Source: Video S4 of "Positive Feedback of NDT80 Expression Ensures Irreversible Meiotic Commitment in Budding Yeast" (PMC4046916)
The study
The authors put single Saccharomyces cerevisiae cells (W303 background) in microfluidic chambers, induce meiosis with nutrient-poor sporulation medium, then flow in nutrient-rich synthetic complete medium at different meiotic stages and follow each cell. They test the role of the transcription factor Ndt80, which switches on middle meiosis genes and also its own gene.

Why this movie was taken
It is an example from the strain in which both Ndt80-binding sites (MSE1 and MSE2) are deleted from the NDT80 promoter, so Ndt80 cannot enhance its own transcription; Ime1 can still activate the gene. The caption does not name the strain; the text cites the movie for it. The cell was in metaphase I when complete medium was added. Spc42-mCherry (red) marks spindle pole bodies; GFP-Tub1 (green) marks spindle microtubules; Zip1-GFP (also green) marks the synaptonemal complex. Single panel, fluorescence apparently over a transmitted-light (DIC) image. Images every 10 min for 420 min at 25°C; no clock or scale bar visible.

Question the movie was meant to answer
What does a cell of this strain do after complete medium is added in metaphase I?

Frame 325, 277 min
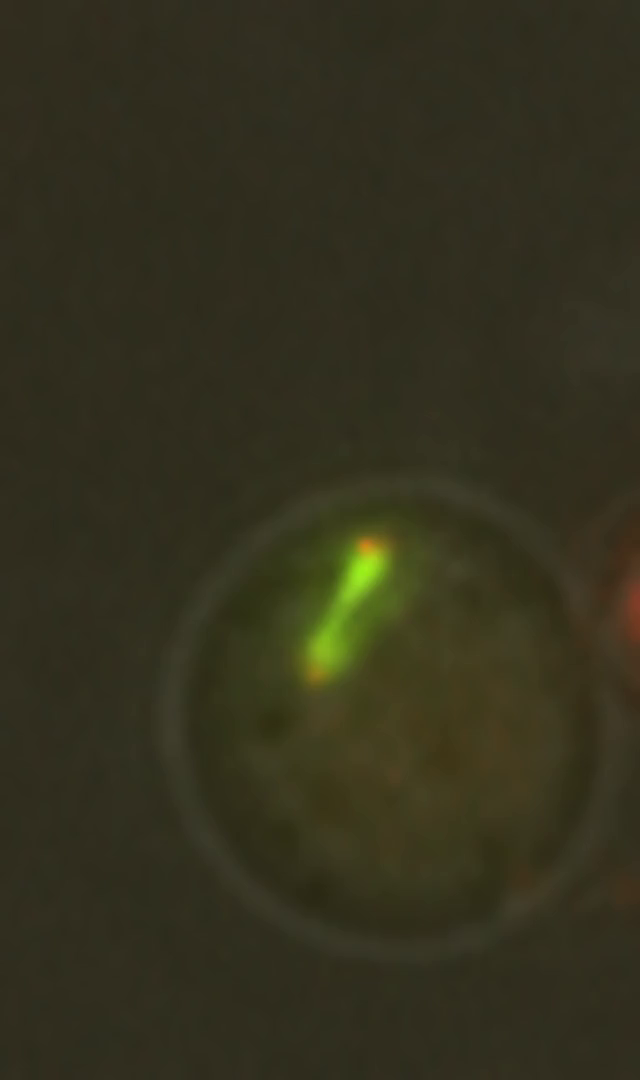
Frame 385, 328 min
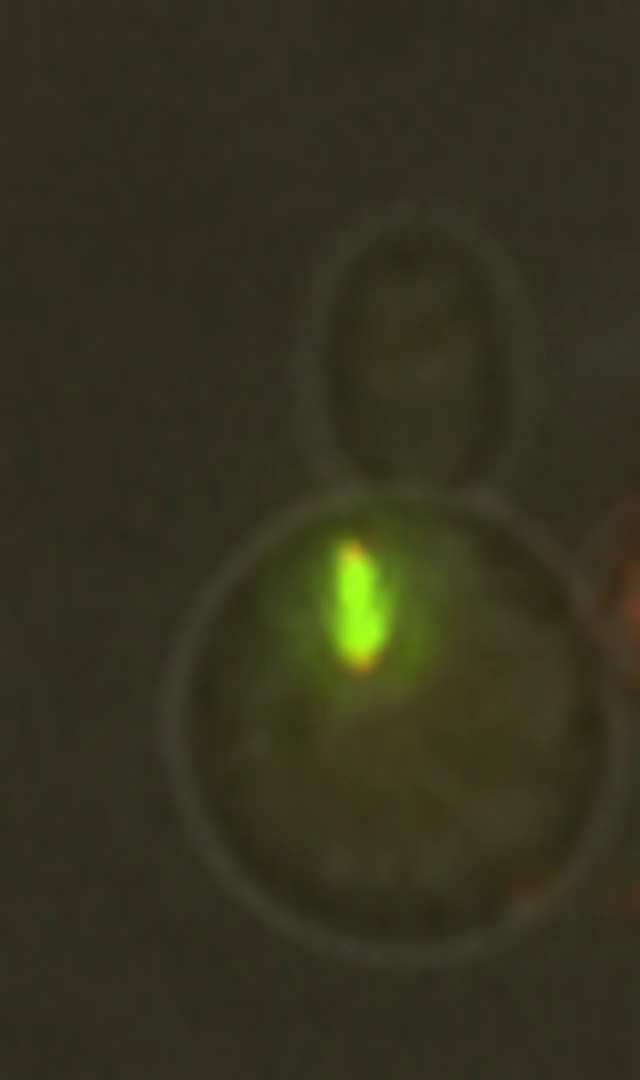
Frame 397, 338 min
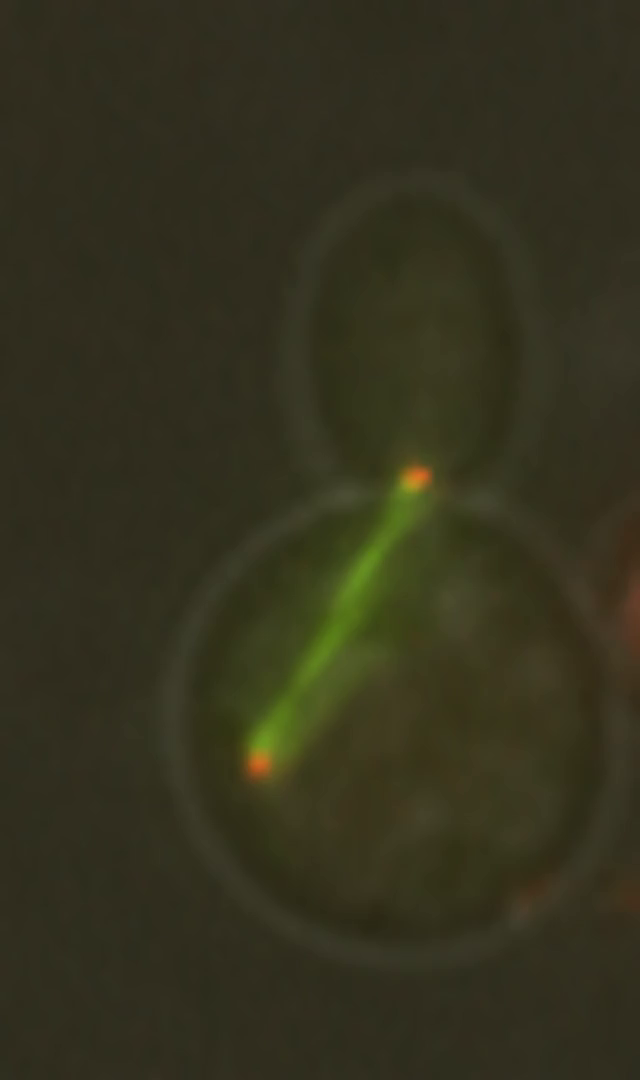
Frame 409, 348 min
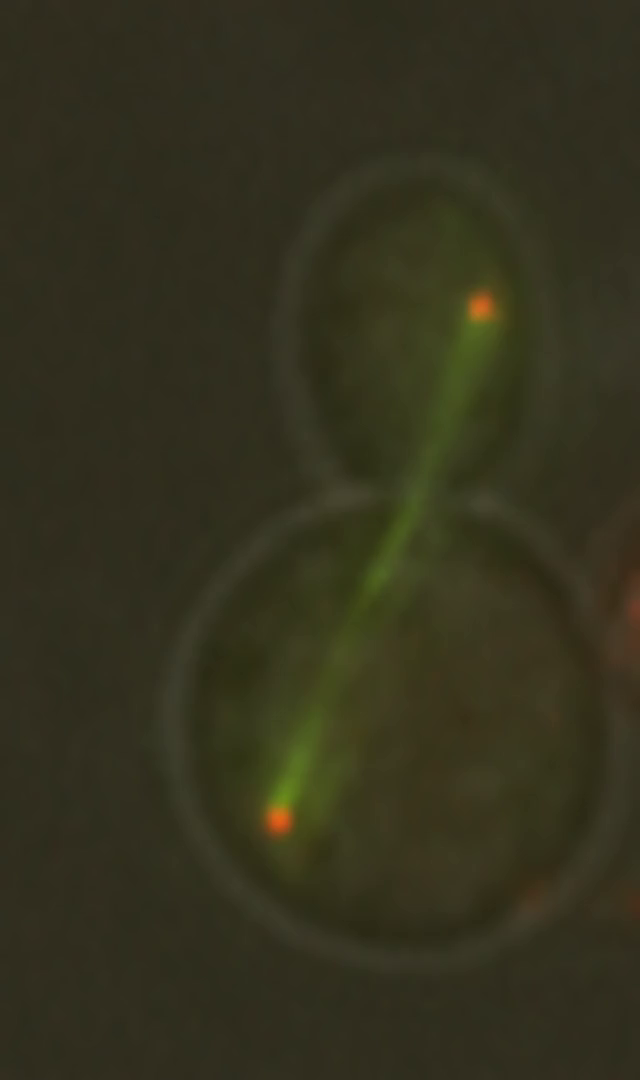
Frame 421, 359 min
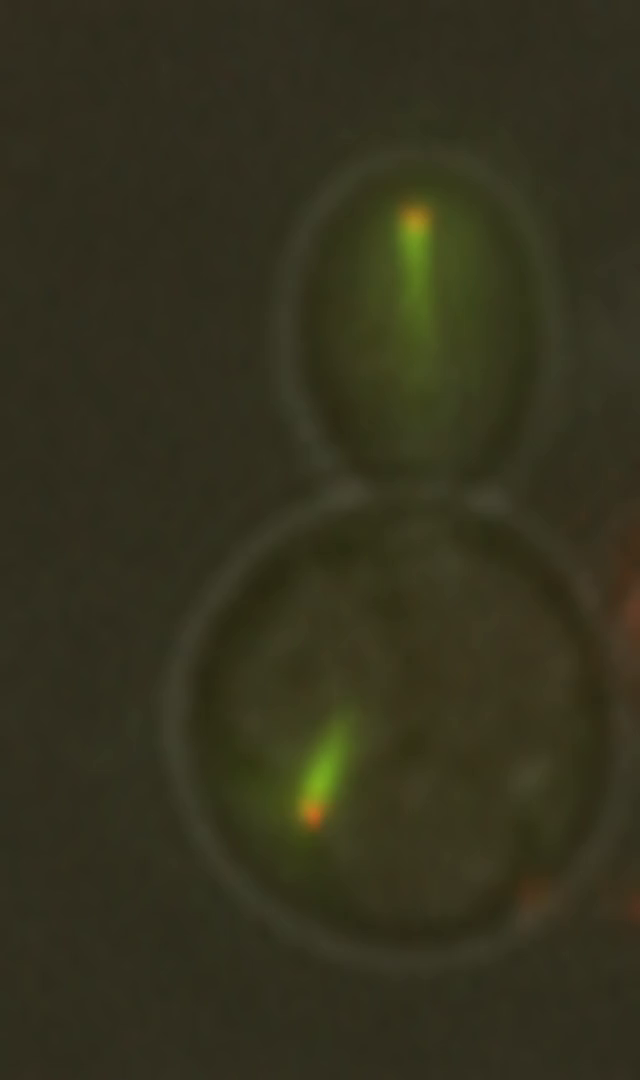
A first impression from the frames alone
Budding is uncoupled from pole duplication: the cell buds with the two spindle poles it already has. Seen: the bud emerges while a bipolar spindle with two Spc42-mCherry foci exists, and no third or fourth focus is resolved before anaphase. Known: G1/S CDK normally drives budding, SPB duplication and replication together, while high M-phase CDK blocks SPB reduplication and represses G1 cyclins. Inference: only the polarity branch of Start may have been switched on, in a cell still at high CDK. If replication was also skipped, this is a growth module added to an ongoing M phase rather than a new cycle from G1. The notes recognise the overlap, but not the missing duplication as a readout of which Start outputs fired.

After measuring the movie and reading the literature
Returning yeast buds using its existing meiotic spindle
A yeast cell abandoning meiosis grows a bud while its two-poled spindle is still in place and divides on it; the paper shows this itself, and the movie cannot tell whether each pole had already copied itself.

The claim that budding occurred without pole duplication cannot be tested by counting foci here, and no marker of CDK or DNA synthesis is present. What can be seen is simpler: when nutrients return, this cell abandons meiosis and buds with a spindle that already has two poles.

Two Spc42 foci stand at opposite spindle ends from about 102 min, some 200 min before the bud, and in 7 of 7 time points from budding to anaphase. The poles are 160 px apart at frame 313, 80 at 337, 90-106 while the bud grows, and 330-552 in anaphase. The spindle shortens but does not collapse.

The order is not special to this mutant. The only other budding cell with the pole marker, wild-type S1, does the same, though it does not show the shortening. S3 lacks the marker but buds with spindles present. S2 stays in meiosis, without a bud, and makes four foci.

The paper reports this. Fig. 6A seems to be this very cell and Fig. 2D a wild-type equivalent. The text gives 79% of 100 metaphase I cells budding and returning to mitosis, and recalls that cells returning from prophase I do not re-replicate. The nearest other paper opened describes return to growth as budding without re-replication. Table S6 contradicts the text by listing 82% as "Finished Meiosis"; I cannot settle which is wrong, but figure and movie show budding. Fig. 5, which plots these outcomes, was read only as caption and text.

Did the poles duplicate unseen? Duplicated poles lie about 80-280 nm apart and widefield does not resolve them, roughly 3-12 px at my estimated scale. A copy added 6-10 px away was detected in 0 of 5 foci; an equal copy needed 25 px for 5 of 5. The missing third focus is therefore uninformative.

Brightness points both ways. The poles are similar in first anaphase (54 and 56; 60 and 74) but about 3:1 in the mother's second division (72 and 22; 62 and 18), as an old/new pair might be. Against that, ratios of 2.1-2.6 occur earlier in the first spindle, and total Spc42 rises from 44-81 to 110-134 toward anaphase, which duplication or fading green bleed-through could cause. That M-phase CDK blocks reduplication makes no duplication somewhat likelier, about 0.6.

So the event is real and ordinary for return to mitosis. The idea that only the polarity branch of Start fired, in a cell at high CDK, remains an untested inference from one cell.

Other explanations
1. Poles duplicated at budding but stayed side by side (about 0.4). For: published spacing 225 nm by SIM and 80-280 nm by PALM, unresolved by widefield, about 3-12 px here, where 0 of 5 tests detect a copy; summed Spc42 rises before anaphase; the mother rebuds by frame 445, about 20 min after spindle disassembly at 421. Against: roughly 3:1 brightness in the next division, which is weak evidence.
2. CDK fell to a G1-like level before budding (about 0.3). For: distance drops from 160 to 80 px between frames 313 and 337. Against: the spindle never disassembles, and S1 shows no such shortening (about 86-109 px, in its own pixels, at frames 253 and 361-397), so shortening is 1 of 2 cells. Untested for lack of a reporter.
3. A well-separated third pole hidden by focus or overlap (<0.05). The images are maximum projections of 4-7 sections, but saturated GFP overlies the spindle centre.
4. Repeated or spliced frames: rejected; every 12-frame block changes.

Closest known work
PMC4046916 (source, opened): same event, filmed, pictured and counted. It does not use pole duplication as a readout of Start.
PMC4734685 (opened): states that return to growth induces budding "in the absence of re-replication", citing Tsuchiya & Lacefield and one other paper. Same uncoupling of budding from replication; differs in being from prophase I and without poles. The cited Cdk1 paper was not found by search and not read.
PMC5266553 (opened): M-phase CDK blocks pole reduplication through Sfi1 and Cdc14 relicenses it between meiosis I and II; same control, in meiosis without budding. Its Spc42 rise at reduplication is only about 1.18-fold.
PMC4564689 (opened): spacing of duplicated poles, mitotic cells.
PMC4207612 and PMC8589840: search results only, not opened.
Left as new: only the unproven statement that poles do not duplicate at this bud.

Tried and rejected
- Counting foci to exclude duplication: rejected; a copy at known spacing is missed in 5 of 5 foci.
- Summed Spc42: rises 44-81 to 110-134 toward anaphase. This goes against no duplication if taken at face value, but coincides with loss of the saturated green spindle, so not interpretable.
- Old/new pole brightness: only a weak hint, since first-spindle ratios already vary up to 2.6.
- Focus widths: 16-27 x 20-33 px at budding and anaphase, larger when tubulin is bright or blurred, no consistent trend.
- Automated detection in S2 failed at many frames; used only where four foci were found, with the frames viewed. S1 frame 397 has a faint extra peak (2.1 against 17.8 and 12.6), left as unexplained.
- My first submission contained an unsupported "18 of 20" tally and called frame 457 a clear control; both are withdrawn.

